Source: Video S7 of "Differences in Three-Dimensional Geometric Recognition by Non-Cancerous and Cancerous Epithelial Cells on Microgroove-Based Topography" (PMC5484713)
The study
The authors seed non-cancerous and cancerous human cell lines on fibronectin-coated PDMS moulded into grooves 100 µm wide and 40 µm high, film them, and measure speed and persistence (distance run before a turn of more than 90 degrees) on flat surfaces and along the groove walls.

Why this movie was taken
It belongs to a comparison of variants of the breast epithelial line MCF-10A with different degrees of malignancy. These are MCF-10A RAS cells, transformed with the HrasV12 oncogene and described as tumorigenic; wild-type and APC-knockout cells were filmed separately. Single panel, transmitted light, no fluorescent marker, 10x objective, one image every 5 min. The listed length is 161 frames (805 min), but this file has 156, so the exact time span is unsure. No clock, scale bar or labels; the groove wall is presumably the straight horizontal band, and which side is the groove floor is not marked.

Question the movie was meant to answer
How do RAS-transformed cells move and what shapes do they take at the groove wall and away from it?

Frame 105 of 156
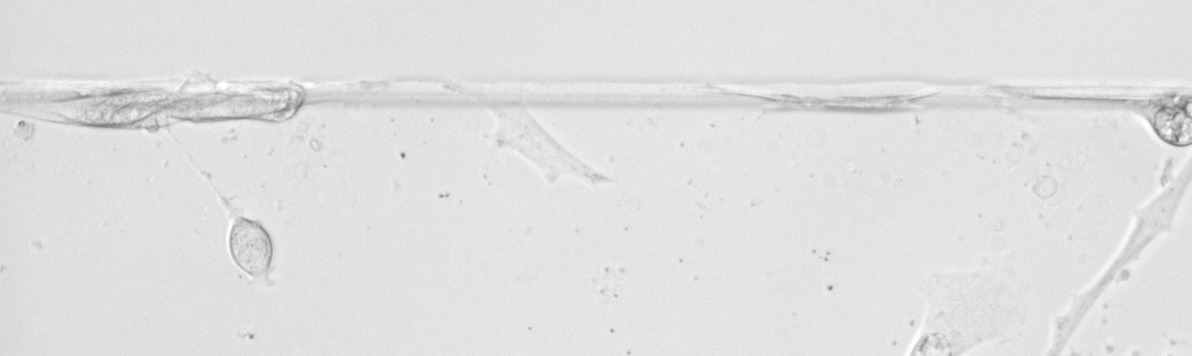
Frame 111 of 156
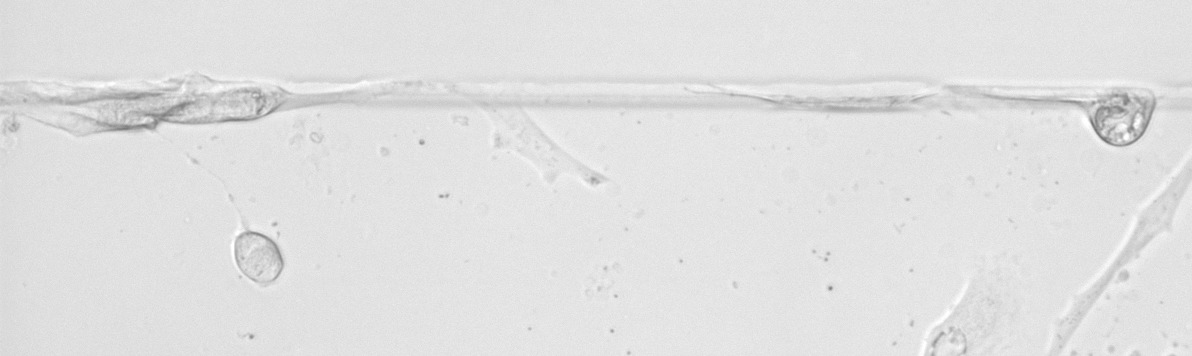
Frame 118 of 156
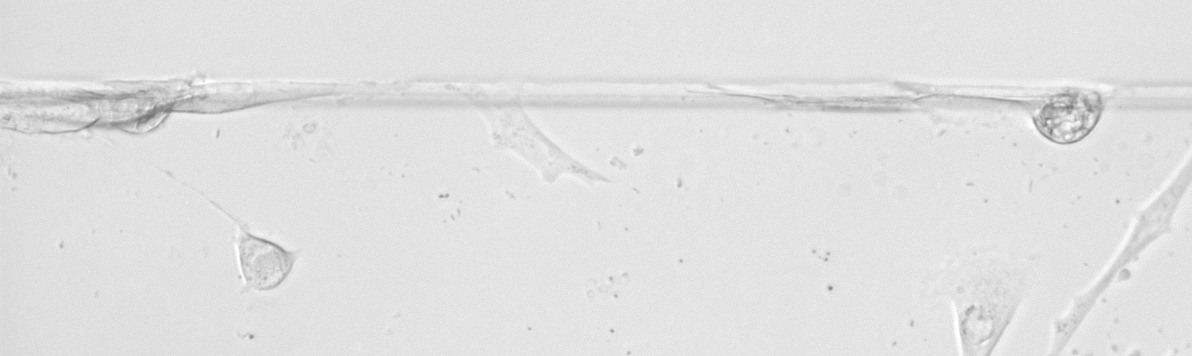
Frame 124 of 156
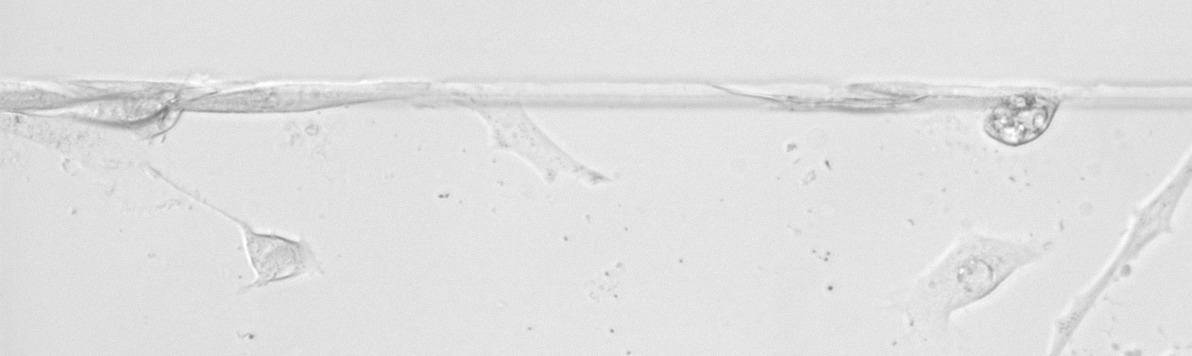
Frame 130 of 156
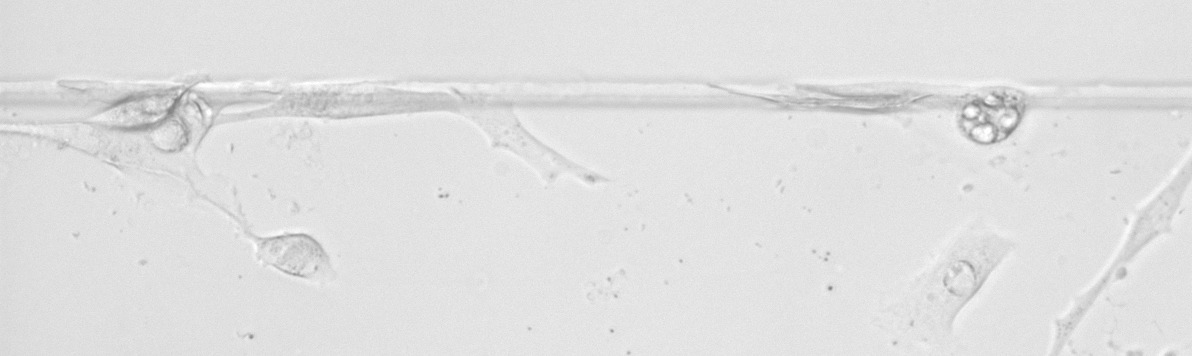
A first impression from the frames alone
Vacuoles appear to coalesce in a migrating cell as its body becomes spherical and slows. Seen: the cell enters filled with many vacuoles and runs steadily as a teardrop. Around 124-130 the vacuoles look fewer and larger, and through 130-142 the body is a near-perfect sphere moving at about a third of its earlier pace. It later speeds up again with the large vacuoles still inside, so they do not block migration. Known: active Ras can drive macropinocytosis, and in some cells runaway macropinosome fusion ends in vacuolar death (methuosis). Inference: this could be a tolerated early methuosis-like state, with swelling or cortical tension briefly uncoupling the body from its front. Contact with the short spindle at about the same time is a competing cause of the slowing.

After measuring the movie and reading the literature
Vacuole-filled cell pauses at a neighbour, then runs
In one film, a Ras-transformed breast cell packed with clear bubbles rounds up and slows while its front edge keeps crawling over a neighbouring cell, then lunges forward; one other cell without obvious large bubbles paused and rounded in a similar way, so the bubbles are not needed for such a pause, but whether they merge cannot be told.

What this film cannot settle comes first: no vacuole label, volume imaging or perturbation exists, so fusion and the cause of the slowing are untested. There is one vacuolated cell.

That RAS-transformed MCF-10A cell enters from the right and glides along the groove wall as a teardrop behind a long thin front. The slowing is real: about 8 px/frame until f125, 2.2 during f130-142, then 16-19. The body looks spherical at about f134-148. Large clear compartments become prominent: bright area rises from about 100 to nearly 300 px between f123 and f130. Fixed specks stay equally sharp, so the stage did not drift.

Coalescence is not established. Bright patches stay at 3-7 per frame. Other measures are less clear: a lower-threshold count falls from 7.7 to 5.6, although it began at 5.3, and small peaks dip to 12 at f150-151. The same kind of count detects a vacuole breakup in the APC-/- movie, 1 to 9 pieces, in a simpler setting. Bright area falls to 95 px by f156 as the cell stretches, but a large vacuole lasts to f154. Simple irreversible fusion fits poorly; local fusion remains possible.

The slowing fits a pause at a neighbour somewhat better. The front reaches a stationary spindle at about f114 and crawls over it at about 6 px/frame while the body does 2.3; the gap widens from about 160 to 204 px by f135 and closes to 116 px by f156. One second runner, with no obvious large vacuoles, stops as a rounded bulge at f78-85 and then leaps at 14.6 px/frame. So 2 of 2 tracked runners stalled and rounded around a contact, and vacuoles are not needed for that. Against this: a third runner shows no clear stall and lunge in the kymograph (not measured); the second runner is reached from behind as it leaps; the first slows an hour after its front made contact; and brightening slightly precedes slowing. Contact as cause is inferred, at about 55%.

This one cell did migrate fast with large vacuoles. Nothing identifies them as macropinosomes, and it does not die on film. A large transient vacuole also occurs without Ras, in one APC-/- cell.

The source text read and Fig. 4 do not report vacuoles; the text reports cancer cells migrating past one another. Ras-driven vacuolisation, vacuole fusion in detached MCF-10A cells and slowing then acceleration at collisions are known. What remains is one new case where these features coincide.

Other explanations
1) Vacuole fusion or swelling causing the slowing (methuosis-like), about 15%. For: active Ras drives macropinosome vacuoles; patches draw together at f121-128 into one lobed region; lower-threshold count falls 7.7 to 5.6; texture scale rises; brightening precedes slowing by 2-3 frames. Against: main count does not fall, lobes persist, and the cell is at its fastest with a large vacuole still visible (f150-154).
2) Real local fusion or swelling not causing the slowing, about 20%. It can coexist with the best explanation and is not excluded at 10x.
3) Spontaneous stretch-and-catch-up of a migrating cell, with the neighbour incidental, about 8%. The 12-frame delay fits; no isolated wall runner was measured to test it.
4) Focus or cell height alone, about 2% for the whole event, though cell height may be part of the appearance.
5) Mitotic rounding: rejected; no division, body full of vacuoles, re-extends. Cell-in-cell: a second contour at f150-153 suggested it, but the spindle reappears behind the passing cell, so overlap is simpler.

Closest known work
Nearest opened: PMC4329815 (passages), review of macropinosome vacuoles and methuosis with H-Ras(G12V) in glioblastoma, gastric carcinoma and osteosarcoma cells; death over 4-6 days in glioblastoma; fusion shown for MIPP, osmotic swelling not ruled out. Same: active H-Ras, phase-lucent vacuoles. Differs: no cell migrating on a wall in the passages read; no death here.
PMC11542918 (opened, passages): detached MCF-10A cells with disrupted F-actin make vacuoles that fuse into one giant vacuole. Same: parent line. Differs: detached, no Ras, not migrating.
PMC3773336 (opened, passages): 1D collisions of neural crest cells; speed drops at contact and then rises with repolarisation; walk-past is a known outcome. Differs: cell type; direction is kept here.
PMC5161303 (not opened; abstract): model of reversing, sticking or walking past.
PMC5484713 (source): walk-past, S8.
Left as new: one H-Ras MCF-10A cell that keeps migrating along a wall while heavily vacuolated, with a change of vacuole appearance around a contact pause.

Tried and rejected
Walking left from the body to find the front failed because of debris and the spindle; replaced by a baseline-subtracted kymograph, unreliable after about f138. Rank correlation of body speed is -0.46 with bright area and +0.32 with body width; frames are serially dependent, so p values are not used. With lags it is -0.58 to -0.60 at -4 to -6 and -0.26 at +6, strongest when area follows speed by 4-6 frames; this disagrees with the onset order (brightening first) and settles nothing. Fixed-threshold counts vary with contrast and cannot give true vacuole numbers. Single vacuoles could not be followed through f119-124. Rounding was judged by eye, as the wall cuts the outline. The third wall runner and isolated runners were not measured. Wild-type S1 runners are bulged bodies at the wall with no obvious clear vacuoles in sampled frames.

